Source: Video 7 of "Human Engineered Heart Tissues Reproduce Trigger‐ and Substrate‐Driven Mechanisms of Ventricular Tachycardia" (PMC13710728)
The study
The authors build millimetre-scale tissues (about 4 mm long) from human iPSC-derived cardiomyocytes and cardiac fibroblasts in collagen, held between two pillars, and use optical mapping to test whether they can model ventricular arrhythmia mechanisms.

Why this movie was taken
It shows one tissue (iPSC line 2, Axol) in an acquired long-QT model: low K+ (2 mM), low Mg2+ (0.5 mM) and 500 nM E-4031, a hERG blocker. Field pacing is 1 Hz; blebbistatin suppresses contraction. Top: normalised voltage (RH-237, left) and calcium (Rhod-2, right), turbo scale 0-1, blue low to red high; circles 1-4 are regions of interest, 4 at the left end, 1 at the right. Bottom: voltage (black) and calcium (green) traces per region, with a moving red time cursor, pacing marks (orange), and the authors' symbols and arrows for early afterdepolarisations (EADs) and triggered activity; right, three enlarged segments. Acquired at 1000 frames/s, about 22 µm resolution; printed clock 0 to 17.952 s.

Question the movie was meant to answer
When and where do voltage and calcium change across the tissue relative to the pacing pulses, and how do the four regions compare?

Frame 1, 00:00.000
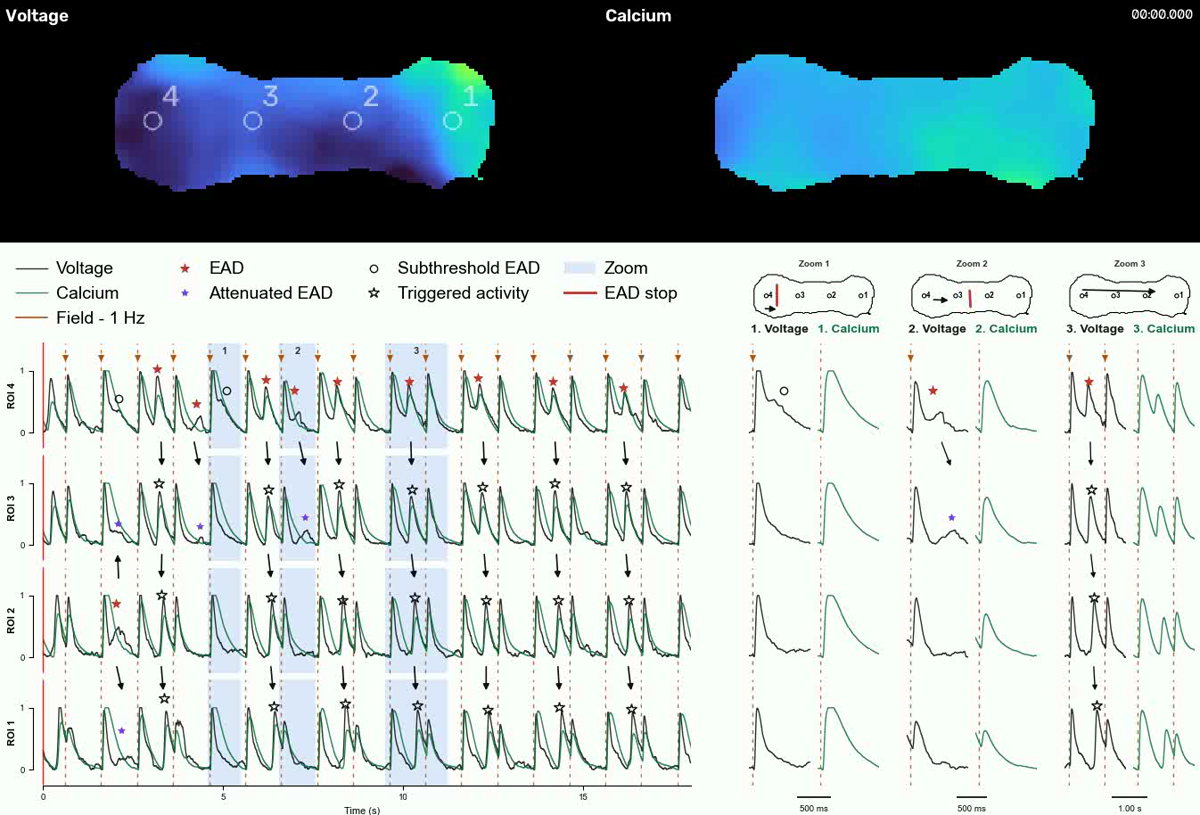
This engineered heart tissue is a small syncytium of human iPSC-derived cardiomyocytes, with fibroblasts, in collagen. Normally a field pulse opens sodium channels, L-type calcium entry triggers sarcoplasmic reticulum release, and potassium currents, including hERG-carried IKr, repolarise the cells, while gap junctions pass excitation along. Here E-4031 blocks IKr, and low potassium further reduces repolarising current; low magnesium probably favours calcium entry. Repolarisation reserve shrinks, so L-type channels can reactivate during a prolonged action potential and produce an EAD. The experiment asks whether such a local EAD dies out or recruits enough neighbouring cells to fire a propagated beat. With blebbistatin suppressing contraction, signal changes mostly reflect voltage and calcium rather than motion.

At time zero the tissue is between beats and unevenly recovered. Regions 4, 3 and 2 are close to their voltage minimum, whereas the end around region 1 is still partly depolarised. Calcium remains intermediate throughout, highest toward region 1, as expected if its removal lags repolarisation. Region 1 was probably the last to activate or repolarise in a beat before the recording. The full traces already show that the next upstroke precedes the first pacing mark (about 0.6 s) and reaches region 4 before region 1, so that beat is not driven by a marked pulse.

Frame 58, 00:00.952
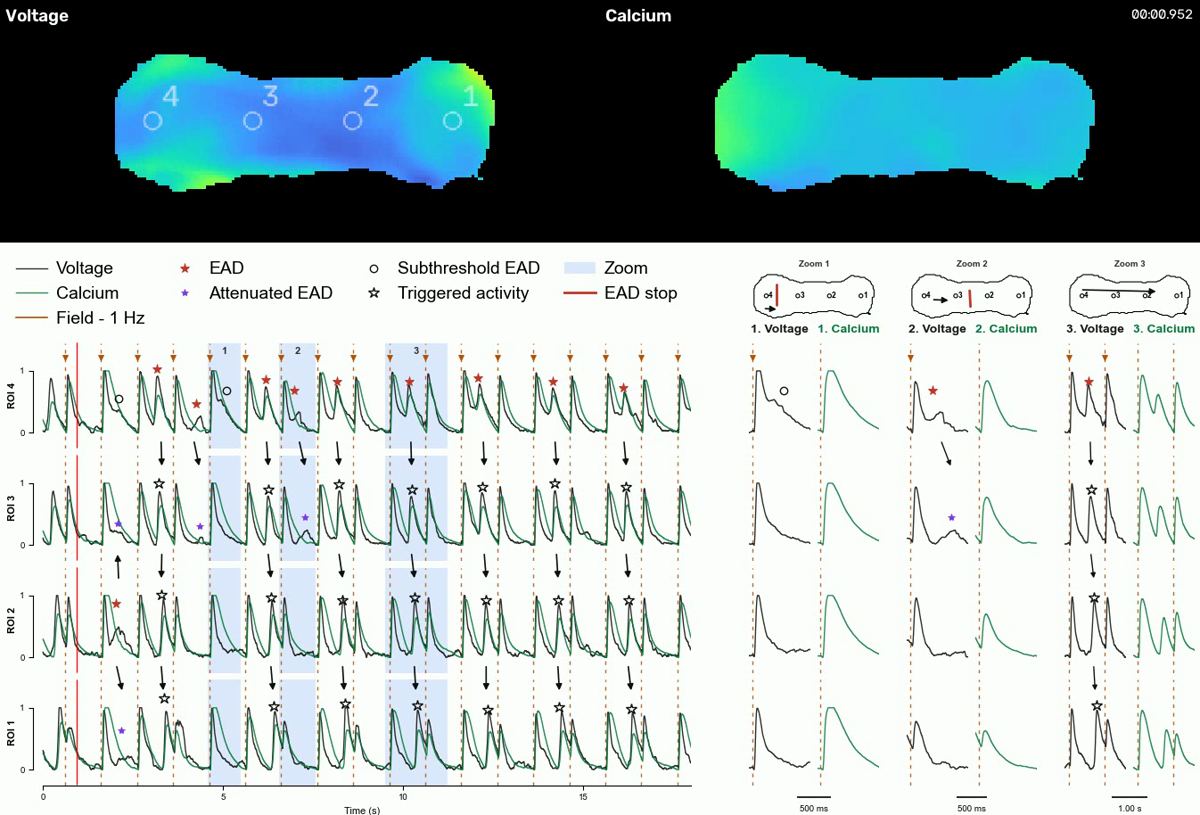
The tissue fires two beats that spread in different ways. In the unpaced beat, cells near region 4 depolarise first (by 0.170 s), and the wave passes regions 3 and 2 to reach region 1 by 0.476 s. That is only about 1 cm/s, suggesting weak coupling or reduced sodium current. RH-237 leads Rhod-2 along the front, as expected if depolarisation triggers calcium release. The movie does not show what started this beat; automaticity or activity left from an earlier beat could explain it.

By 0.646 s, just after the first pacing mark, region 4 has recovered while region 1, activated last, remains partly depolarised with high calcium. This supports the earlier reading of time zero. The pulse then excites all four regions almost together, since a field stimulates cells directly. Region 1 gives smaller voltage and calcium peaks, probably because its channels and calcium release have not fully recovered.

By 0.952 s voltage is falling throughout, and calcium remains highest near region 4. No EAD is marked in either beat.

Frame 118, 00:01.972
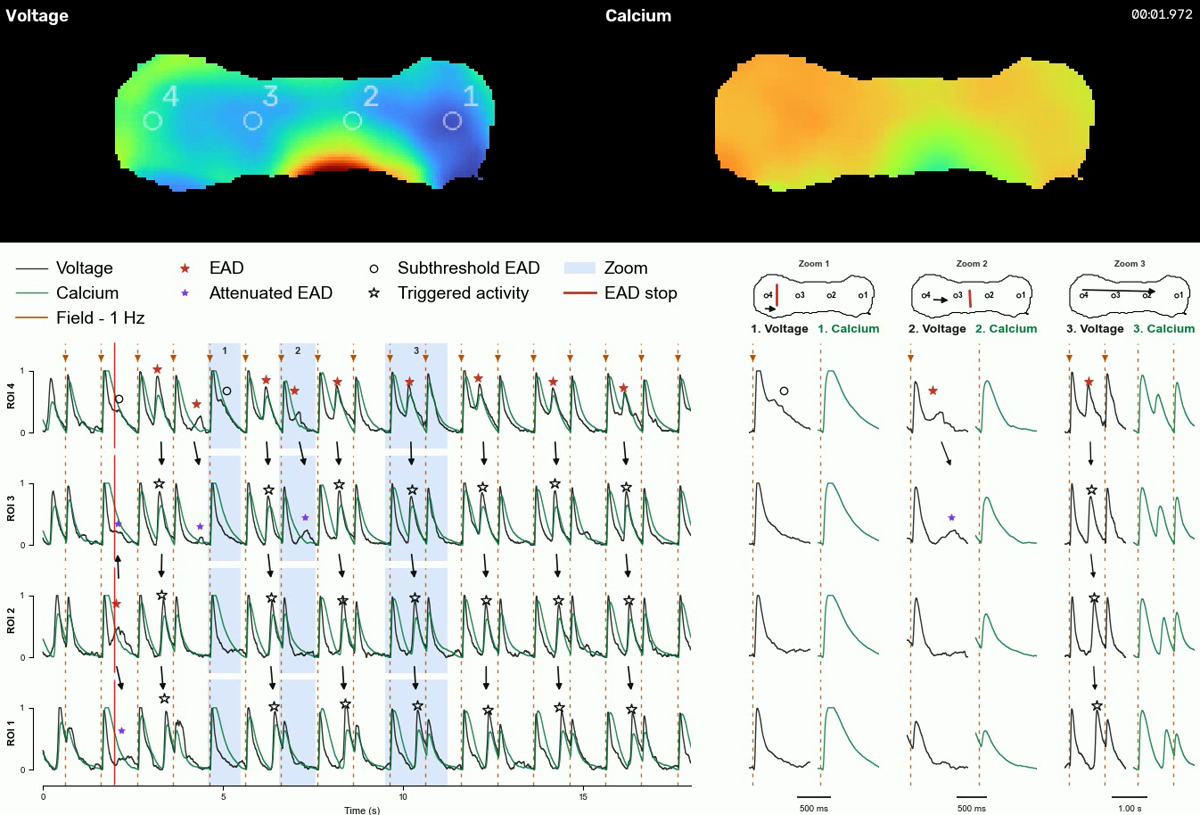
With a full pacing interval to recover, the tissue gives a much stronger paced response, then produces its first marked EAD. A small depolarisation along the edge between regions 4 and 3 near 1.1 s fades without spreading, and voltage and calcium are near their minima almost everywhere by 1.632 s. After the next pulse, Rhod-2 reaches the top of its range from region 4 to region 1. Region 1's stronger response supports the earlier idea that incomplete recovery limited its previous beat.

Repolarisation is then uneven. Cells along the tissue edge beside region 2 repolarise only about halfway by 1.8 s, and by 1.972 s they have depolarised again to near maximum while region 1 keeps falling. No pulse falls in between. Reactivated L-type current is the usual explanation, but it should admit calcium, whereas Rhod-2 here falls as voltage climbs and becomes the lowest in the tissue. That mirror image suggests voltage-dye bleed-through or slight edge movement, so calcium cannot settle the cause. The graded voltage fall around the focus suggests neighbours are draining its current. The traces mark an EAD in region 2, attenuated EADs in regions 3 and 1 and a subthreshold EAD in region 4, so this one apparently fails to trigger a full beat.

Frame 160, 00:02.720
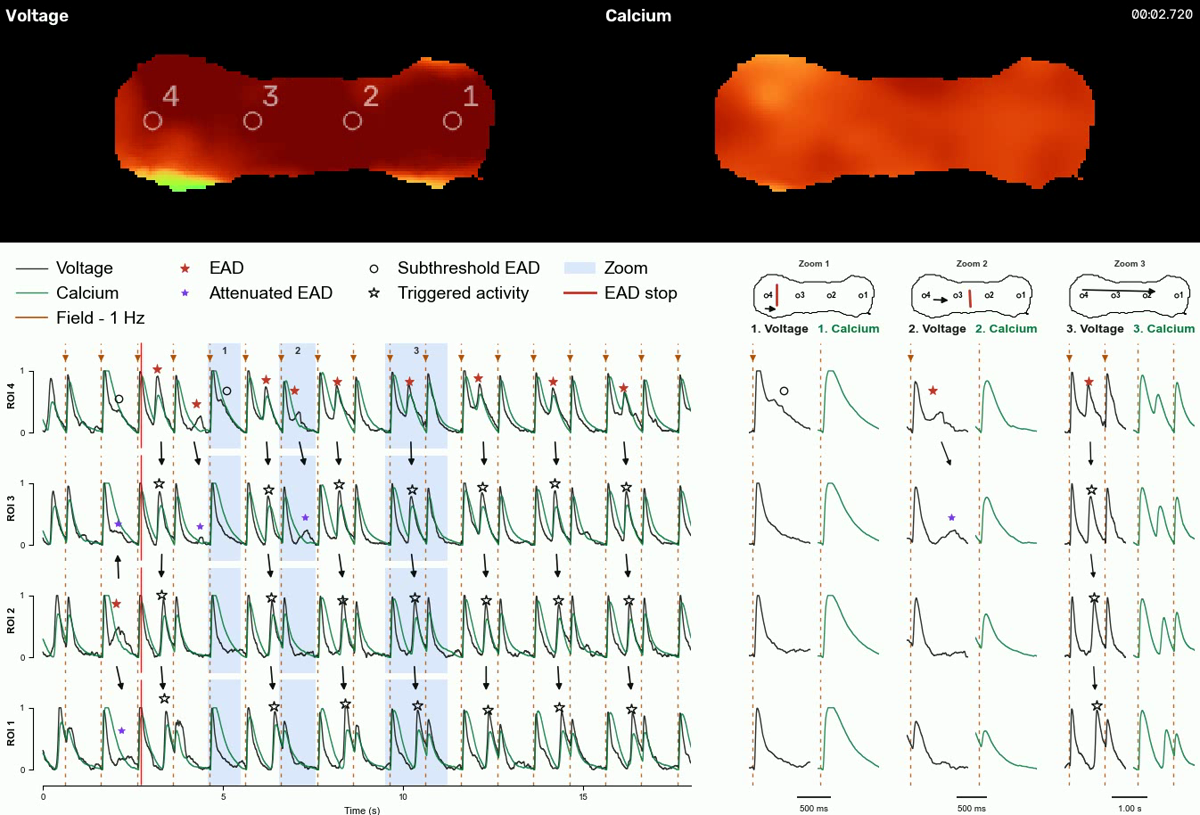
The EAD travels but fails. The depolarised focus first widens and spreads inward, lifting region 2 to nearly half its range by about 2.1 s. It then creeps along the tissue edge toward region 1, shrinking until it vanishes by 2.584 s. It covers roughly 0.8 mm in nearly half a second, several times slower than the unpaced beat. Region 1 rises only to about a fifth of its range, while regions 3 and 4 merely pause in their repolarisation, as the attenuated and subthreshold marks indicate. Probably a few cells at the front still reactivate inward current, but coupled, repolarised neighbours drain it faster than new cells are recruited. No second Rhod-2 transient appears. Calcium decays throughout, and its minimum moves with the depolarised patch, again in mirror image.

The next pulse, near 2.6 s, finds a recovered tissue and excites all four regions strongly by 2.720 s. Cells at the edge beside region 4 are less depolarised, either activating late or already repolarising; that gradient may matter for the EAD marked there next.

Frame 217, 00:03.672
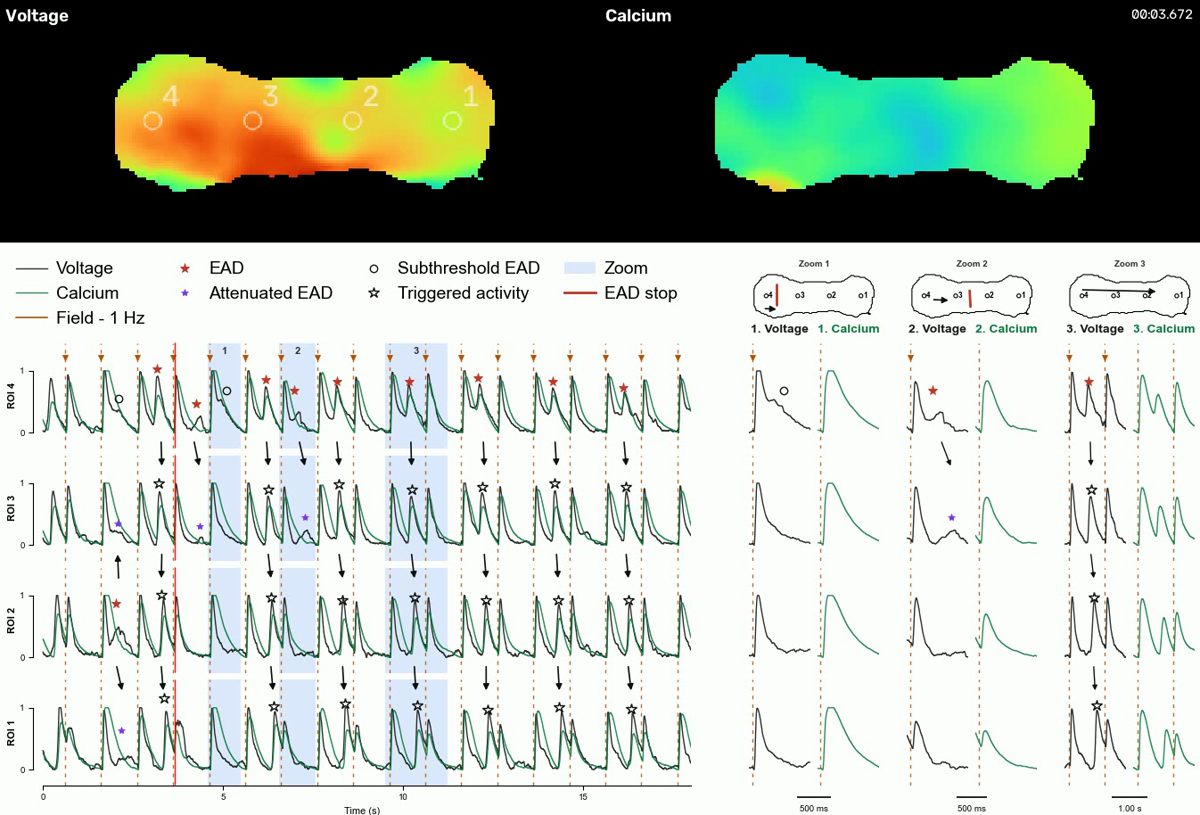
This time the EAD captures the whole tissue. After the paced beat, regions 3, 2 and 1 are almost repolarised by 3.026 s, but the end beyond region 4 stays slightly depolarised. It fires between pulses: region 4 depolarises strongly by 3.162 s, and the front crosses region 2 near 3.28 s to reach region 1 near 3.37 s, at roughly 1.2 cm/s. Unlike the failed EAD, it carries a second Rhod-2 transient, so cells along the way regenerate full beats with calcium release. A larger source facing recovered cells probably explains the success. Delayed afterdepolarisation or automaticity remains possible, since normalised voltage hides the take-off potential.

The edge beside region 4 stayed depolarised longer than its neighbours at 2.856 s, favouring late activation there over early repolarisation. The opening unpaced beat shared this origin, direction and speed, so it may have been triggered too.

The pulse near 3.6 s re-excites all four regions almost together. Region 1, activated last, starts from a partly depolarised state with residual calcium and is still rising at 3.672 s.

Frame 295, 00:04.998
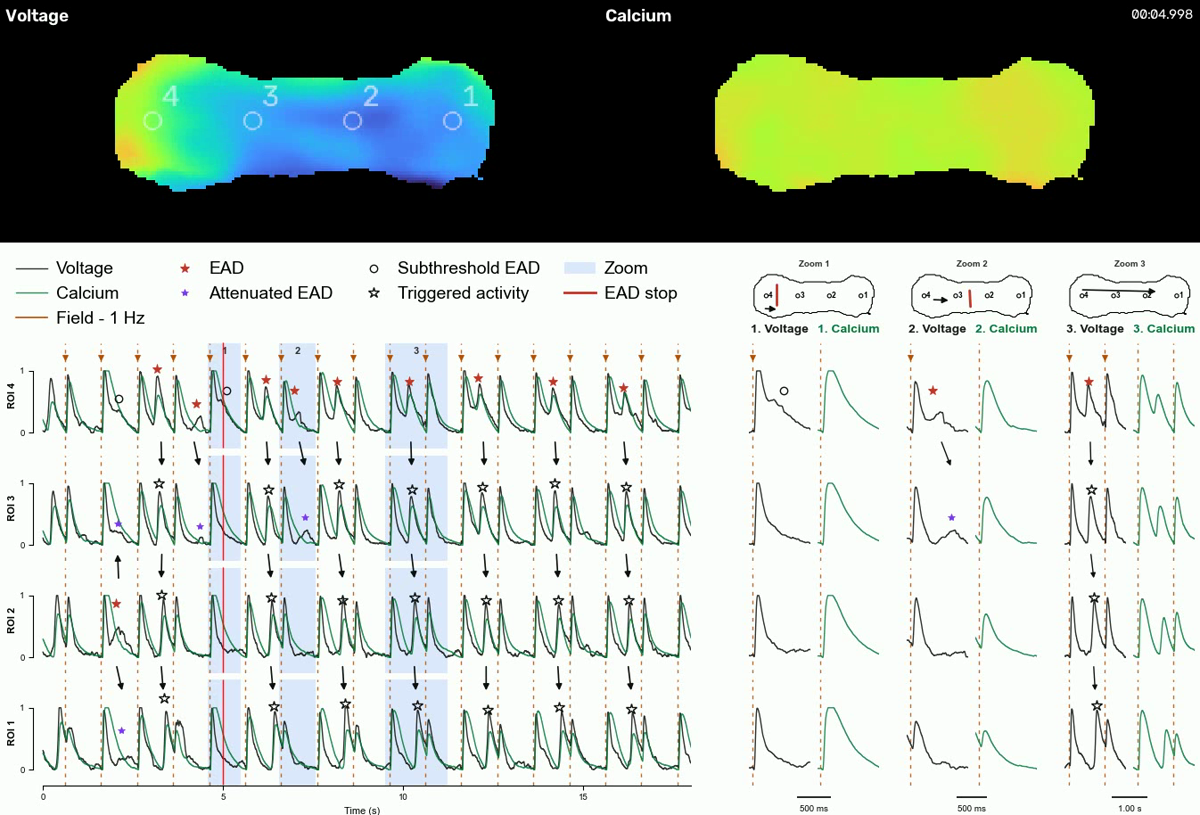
The tissue makes another EAD, but this one dies within part of the syncytium. First, region 1's paced response outlasts the others: it rises with the rest but stays depolarised about 0.1 s longer, and edge cells beside it remain near maximum at 3.876 s while regions 2 to 4 have largely repolarised. The pulse caught these cells only about 0.3 s after the triggered beat, so their repolarising currents may have been overtaken by renewed inward current.

From about 4.05 s, with no new pulse, cells along the edge beside region 4 depolarise strongly. The activity spreads inward, reaching regions 4 and 3 by 4.352 s but weakening as it goes, and is gone by 4.556 s, probably because coupled neighbours drain it. At the focus Rhod-2 collapses within about 0.1 s as voltage jumps, then recovers as voltage falls. Depolarisation should not empty the cytosol so fast, so bleed-through or edge movement probably shapes this local calcium signal, and it gives no evidence of calcium entry.

The next pulse finds recovered cells and evokes maximal calcium everywhere. By 4.998 s regions 3 to 1 have mostly repolarised, but the end beyond region 4 has not. Calcium is nearly uniform, so a voltage-current difference probably underlies this gradient, where the traces mark a subthreshold EAD.

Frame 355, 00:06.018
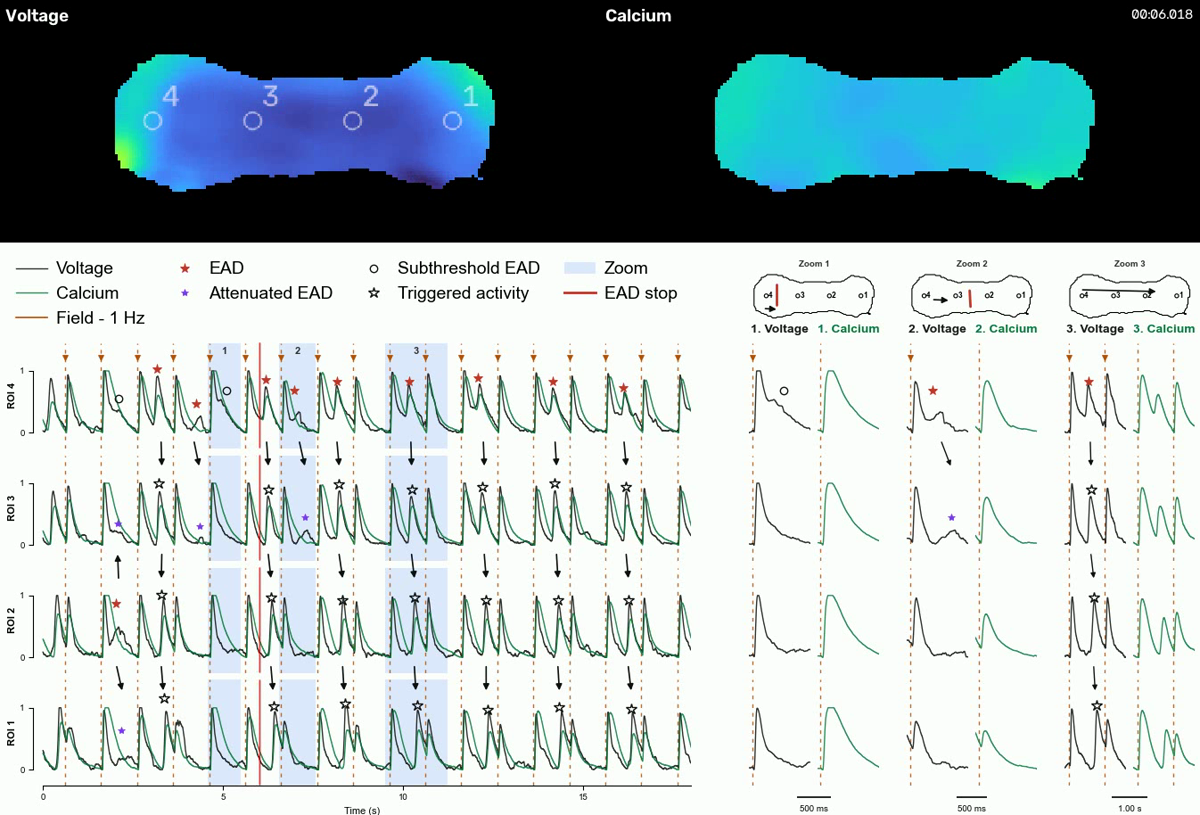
The tissue holds two local depolarisations in check, then prepares another at the region 4 end. The subthreshold EAD there only slows repolarisation: depolarisation lingers beyond region 4, fades through 5.168 s and never recruits region 3, probably because inward current is too small against the load of coupled, repolarised neighbours.

A second focus, unmarked in the traces, appears at the edge between regions 2 and 1 by 5.168 s, more than half a second after the pulse. It grows until about 5.51 s and fades just before the next pulse, leaving only faint depolarisation in regions 2 and 1. It lies near where the first failed EAD ended, so these cells may have especially low repolarisation reserve, although such a slow, late rise also fits automaticity.

The pulse near 5.6 s excites nearly everything. By 5.848 s voltage is falling and Rhod-2 is just past its peak. The second focus is now the most repolarised area, with the highest calcium; this reversal strengthens the suspicion of dye bleed-through.

By 6.018 s regions 3 and 2 have repolarised, but cells beyond region 4 remain depolarised. The traces mark a capturing EAD there next, so recovered neighbours alone do not explain success.

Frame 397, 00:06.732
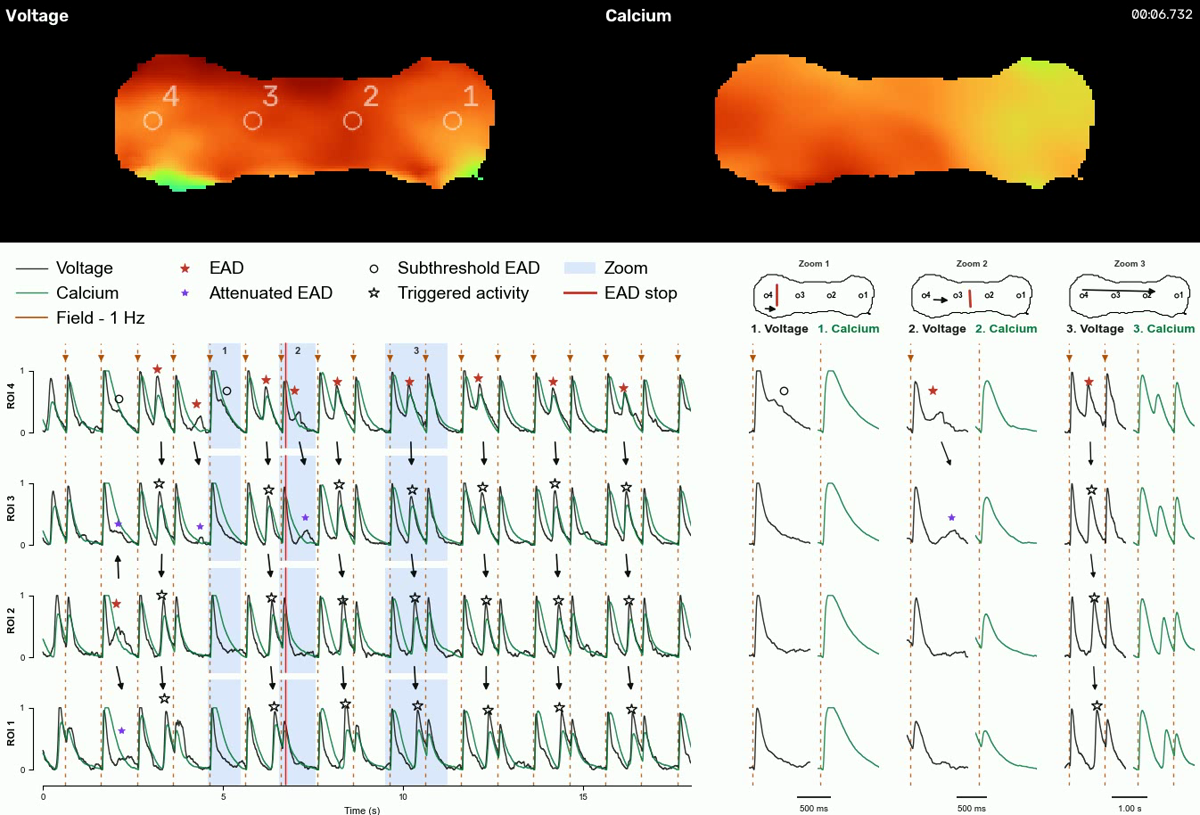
The region 4 end fires another EAD that becomes a propagated beat. Cells beyond region 4 never visibly repolarise fully: their depolarisation strengthens from 6.018 to 6.120 s while the rest reaches its voltage minimum. The wave then passes region 3 by 6.256 s, fills region 2 by 6.392 s and peaks at region 1 by 6.494 s, again at about 1 cm/s and with a matching Rhod-2 transient. At 6.018 s this end held no clear calcium excess over the region 1 end, which did not fire. That favours reactivated L-type current over a calcium-driven delayed afterdepolarisation, although the precise take-off is unseen.

Unlike the subthreshold EAD at the same end, this depolarisation grew before spreading. Probably enough cells reactivated together to supply current to recovered neighbours.

The pulse near 6.6 s finds region 1 still recovering. By 6.732 s, voltage is high almost everywhere but Rhod-2 is lowest around region 1, consistent with incompletely recovered calcium entry or release there.

